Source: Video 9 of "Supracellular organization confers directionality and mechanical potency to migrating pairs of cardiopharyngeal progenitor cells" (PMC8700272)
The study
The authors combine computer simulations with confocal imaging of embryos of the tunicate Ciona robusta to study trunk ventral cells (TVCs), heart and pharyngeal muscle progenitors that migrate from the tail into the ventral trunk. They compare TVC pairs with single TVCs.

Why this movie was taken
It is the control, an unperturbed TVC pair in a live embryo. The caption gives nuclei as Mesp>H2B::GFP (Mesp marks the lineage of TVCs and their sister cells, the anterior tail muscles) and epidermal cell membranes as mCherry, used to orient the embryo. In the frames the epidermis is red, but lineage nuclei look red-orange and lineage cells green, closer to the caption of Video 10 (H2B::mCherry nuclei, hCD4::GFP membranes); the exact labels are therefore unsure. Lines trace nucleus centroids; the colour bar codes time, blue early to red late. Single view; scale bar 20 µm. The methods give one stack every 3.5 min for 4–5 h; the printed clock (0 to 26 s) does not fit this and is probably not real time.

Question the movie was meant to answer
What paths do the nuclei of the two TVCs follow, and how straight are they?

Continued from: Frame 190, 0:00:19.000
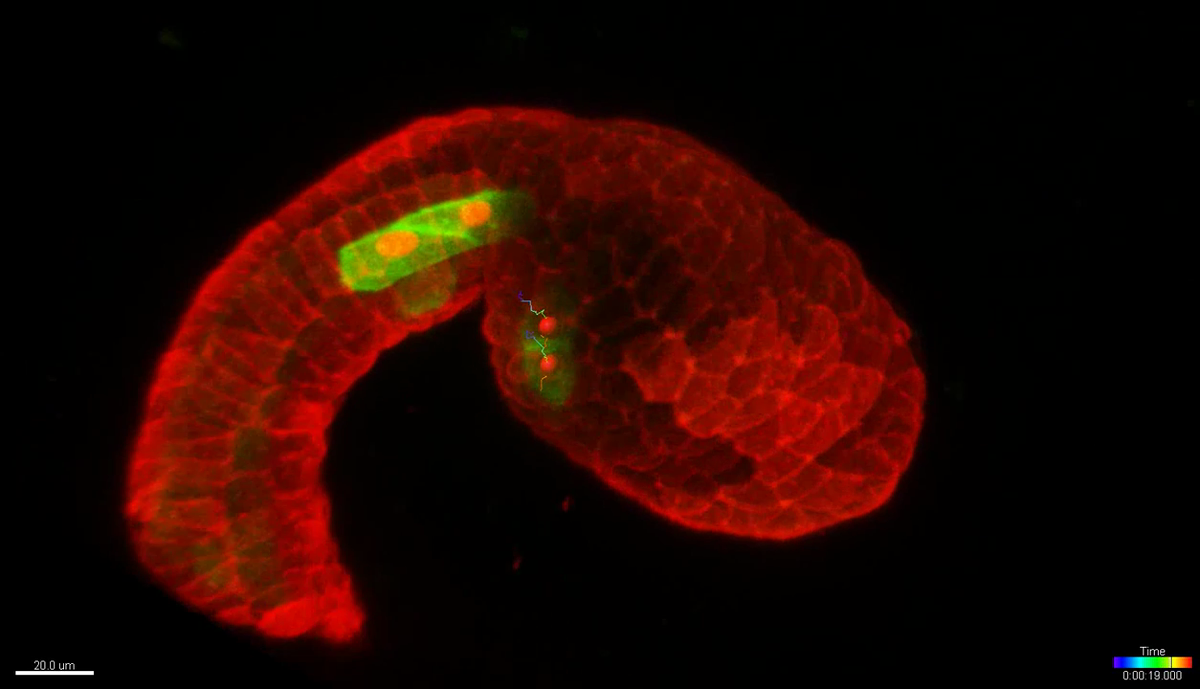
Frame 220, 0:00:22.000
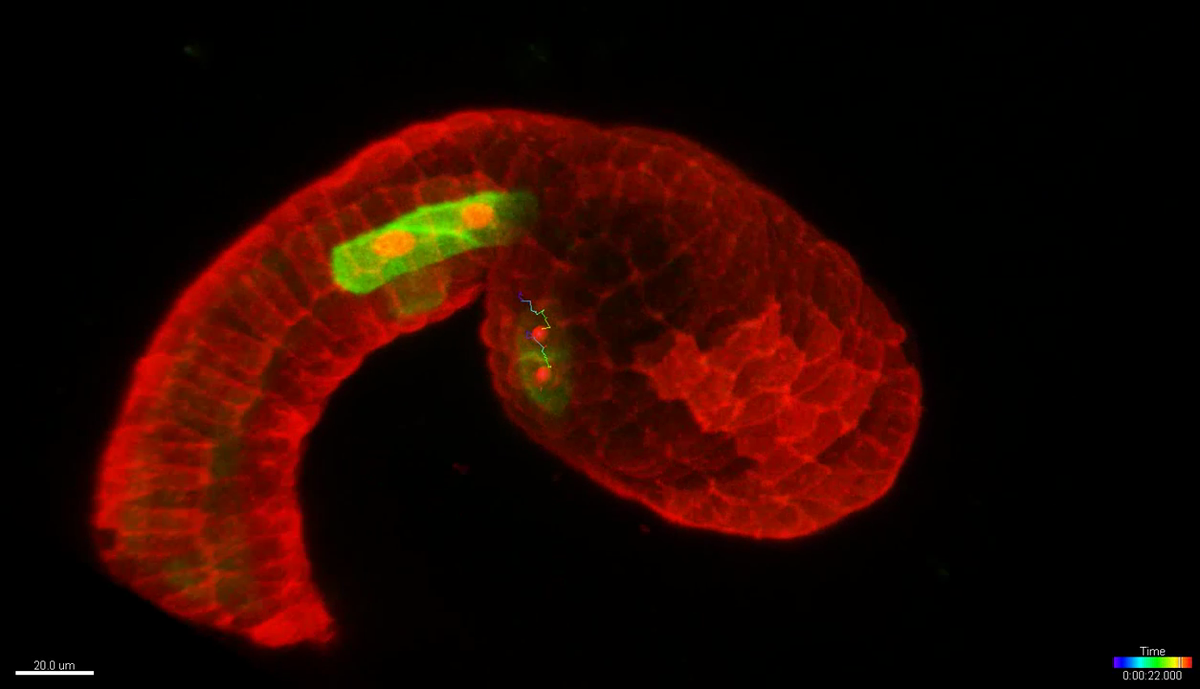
The TVC pair makes a convincing advance, about 2.5 µm ventrally, while the surrounding trunk moves ventrally by about 1 µm at most. The steps again seem to alternate: the leader's nucleus moves first, the trailer's catches up, closing their spacing to just under 10 µm, then the leader steps again, restoring roughly 10.5 µm. Each change is near the measurement limit, but the order repeats the previous cycle. The contact band and the trailer's rear edge both move forward by about 3 µm, and the front of the lineage label by about 1.5–2 µm. All parts of the pair therefore advance, which favours whole-cell translocation over nuclei merely shifting inside the cells, and the rear gains on the front. Leader traction and trailer retraction across a maintained contact would explain this.

The trailer's nucleus now reaches the level of the leader's first tracked position, but by a bowed path. Both nuclei also veer 1–2 µm tailward while the flank epidermis moves away from the tail, so simple carriage with the flank does not explain the turn. Paired migration is directional without being straight.

The muscle nuclei spread only slightly, to about 22.5 µm, while their block keeps lengthening. The distal tail swings outward by several micrometres with its epidermal pattern preserved, as expected of bending.

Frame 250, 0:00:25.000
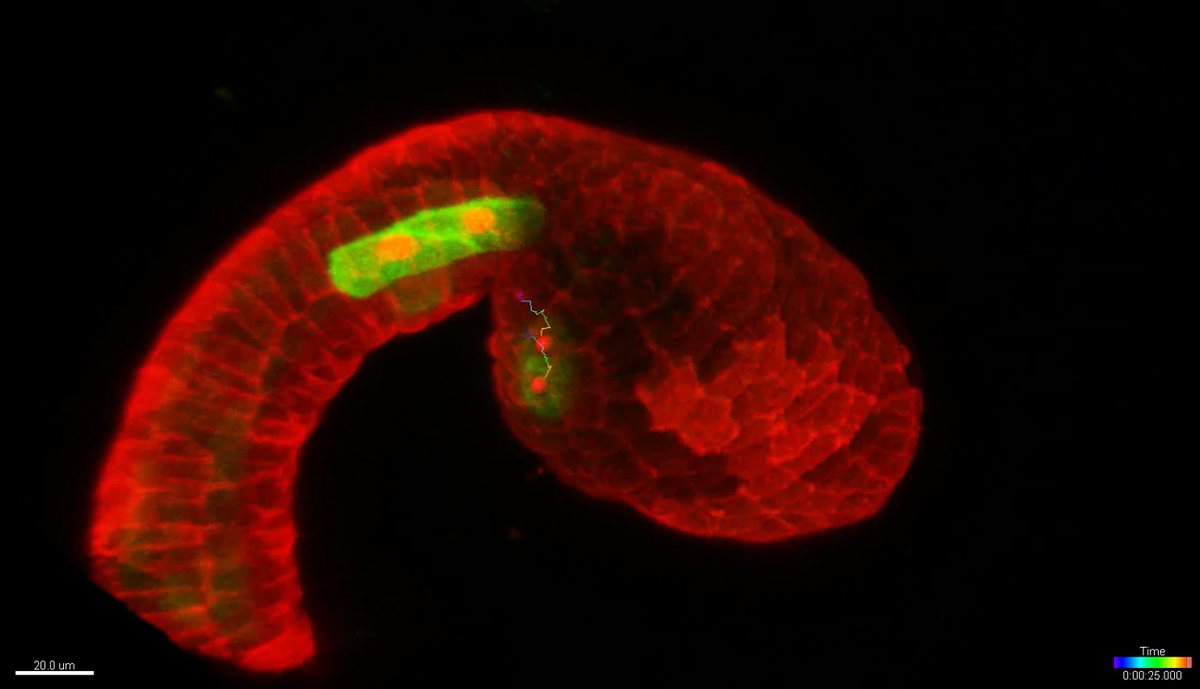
The TVC pair moves another 2.5 µm ventrally, but the trunk moves at least as far, so this may be entirely carriage. The flank and head epidermis slide ventrally by about 4–7 µm and the ventral rim texture by about 3 µm, most strongly late in the interval, while the trunk outline holds, as expected if the embryo rolls on its long axis. The nuclei remain about 11 µm apart, without a clear alternating step.

The pair itself becomes more compact. The trailer's rear edge draws in by roughly 4 µm while the label front advances only about 1 µm, so the labelled patch looks shorter and rounder. The sharp contact band gives way to patches of label around the leader's nucleus. Continued rear retraction or rearrangement of the contact could produce this, but a rolling view would also blur an interface seen edge-on.

Both nuclei have now travelled roughly 14.5 µm net along similarly bowed paths, first away from the tail and then partly back toward it. The shared bend could reflect mechanical coupling and a common route, or trunk motion acting on both. Without correction for that motion, the kinks can't be read purely as TVC steering.

The muscle nuclei stay about 22 µm apart, though their block still lengthens by about 3 µm. The distal tail swings several micrometres farther outward.

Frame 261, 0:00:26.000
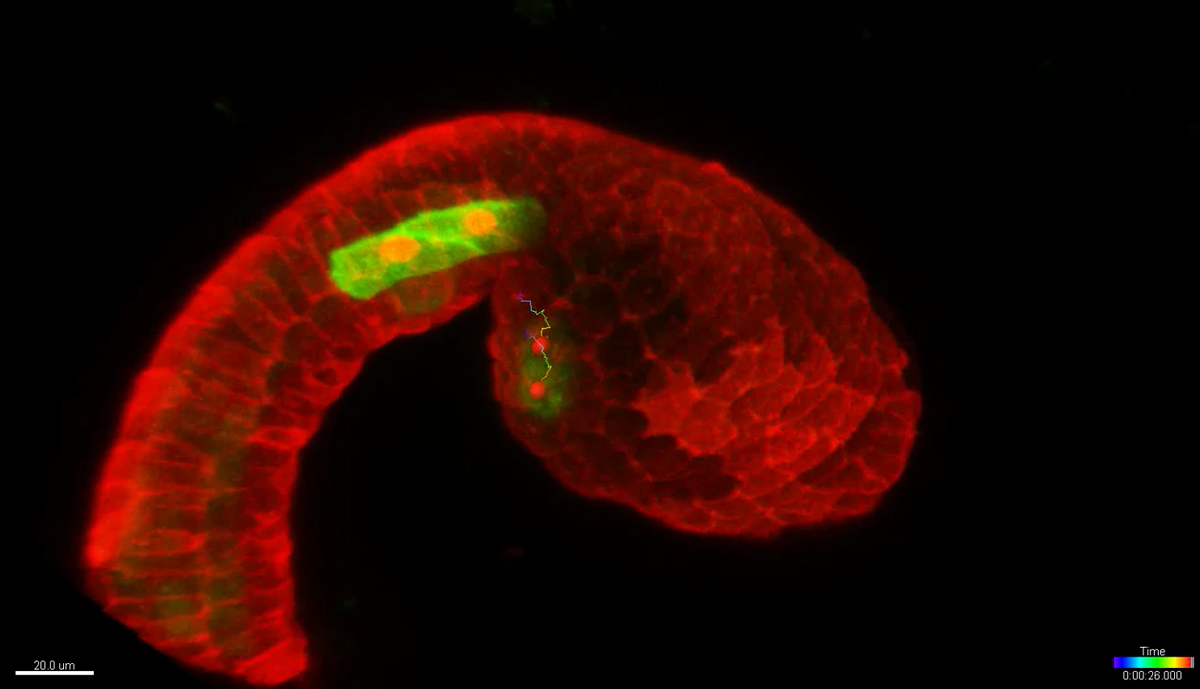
The TVC pair makes only a small final step. Both nuclei move about 1 µm ventrally, close to the measurement limit, still about 11 µm apart with no alternating order. The nearby trunk epidermis slides ventrally by 1–1.5 µm in the same interval, continuing the roll, so carriage is enough to explain the step. The front of the lineage label doesn't clearly advance, so nuclei shifting within the cells is also possible.

Across the movie, each nucleus has gained roughly 15 µm net. The drawn tracks are about 22 µm long for the leader and 25 µm for the trailer, so net displacement is about 0.7 and 0.65 of path length. Their similar displacement and nearly constant spacing fit a coupled pair that keeps its leader–trailer order, and the pair's label now ends well clear of the muscle block. Directionality is therefore persistent but not straight, with an unknown share of the kinks coming from embryo motion. Whether pairing straightens migration needs the single-TVC comparison.

The muscle nuclei remain about 22 µm apart and their block does not measurably lengthen over this last step, while the distal tail swings a few micrometres farther outward.

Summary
Two sister fates of one Mesp lineage part ways. From other work, FGF signalling turns the smaller daughters into motile TVCs, while the larger daughters become tail muscle. At 0 s the TVCs lie end to end just inside the trunk, but faint label still links the trailer's rear to the muscle block. That link parts by about 7–8 s. Until 22 s the pair gains roughly 14 µm on the trunk epidermis, unevenly and with a strong stretch at 8–14 s, because the trunk itself drifts slightly dorsally. From 16 to 22 s the leader's nucleus steps first and the trailer's catches up. After 22 s the trunk rolls ventrally at least as far as the nuclei move, so later steps may be carriage. By 26 s each nucleus has moved about 15 µm, still 9–12 µm apart and in the same order.

A bright transverse band between the nuclei, clear from 7 to 22 s, probably marks the leader–trailer contact. The pair also compacts: between 8 and 26 s its rear edge moves about 15 µm forward but its front only about 8 µm. Protrusions were not resolved.

The muscle cells lengthen with the tail, their nuclei spreading from about 14.5 to 22.5 µm and their block from about 30 to 49 µm. The trailer–muscle gap grows from about 20 to 36 µm, through both TVC migration and tail movement.

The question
The movie answers this partly. Both nuclei move ventrally along similar bowed paths, first away from the tail (0–19 s), then partly back toward it (19–26 s), with small zigzags. Net displacement is about 0.7 of the drawn path for the leader and 0.65 for the trailer. Lightly smoothed nuclear positions give 0.75–0.8, so the value depends on how much jitter is counted. The paths are persistent but not straight, and the trailer's is the more kinked. The complete tracks at 26 s show this best; 14 and 19 s show the bend forming.

Trunk drift and rolling add an unknown share of the kinks, and movement in depth is hidden in a single view. One pair, without single TVCs, cannot show whether pairing straightens migration.

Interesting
1. *Alternating steps.* From 16 to 22 s the leader's nucleus advances before the trailer's, twice, while the contact band persists. This could reflect leader traction followed by trailer retraction. Confidence is low to moderate, because steps are near the measurement limit. Faster 3D imaging of membranes and myosin, corrected for trunk motion, would test it.

2. *The rear gains on the front.* The trailer first loses its link to the muscle block, then the pair shortens from about 39 to 30 µm between 8 and 26 s while nuclear spacing barely changes. Rear retraction would do this; rolling or dimming of the thin rear could exaggerate it. Confidence is moderate that the rear edge moves farther than the front, low about the cause. Segmenting both cells in 3D, with and without blocking trailer myosin, would test it.

3. *Muscle nuclei and muscle block uncouple.* The muscle nuclei stop spreading after about 22 s, yet their block still lengthens by about 3 µm until 25 s. Stretching may therefore continue at the cell ends, or rolling and brightening label may reveal more of the block. Stretching is fairly certain; a link to migration is speculative. Blocking notochord elongation while measuring TVC displacement within the trunk would test whether elongation helps separate the fates.

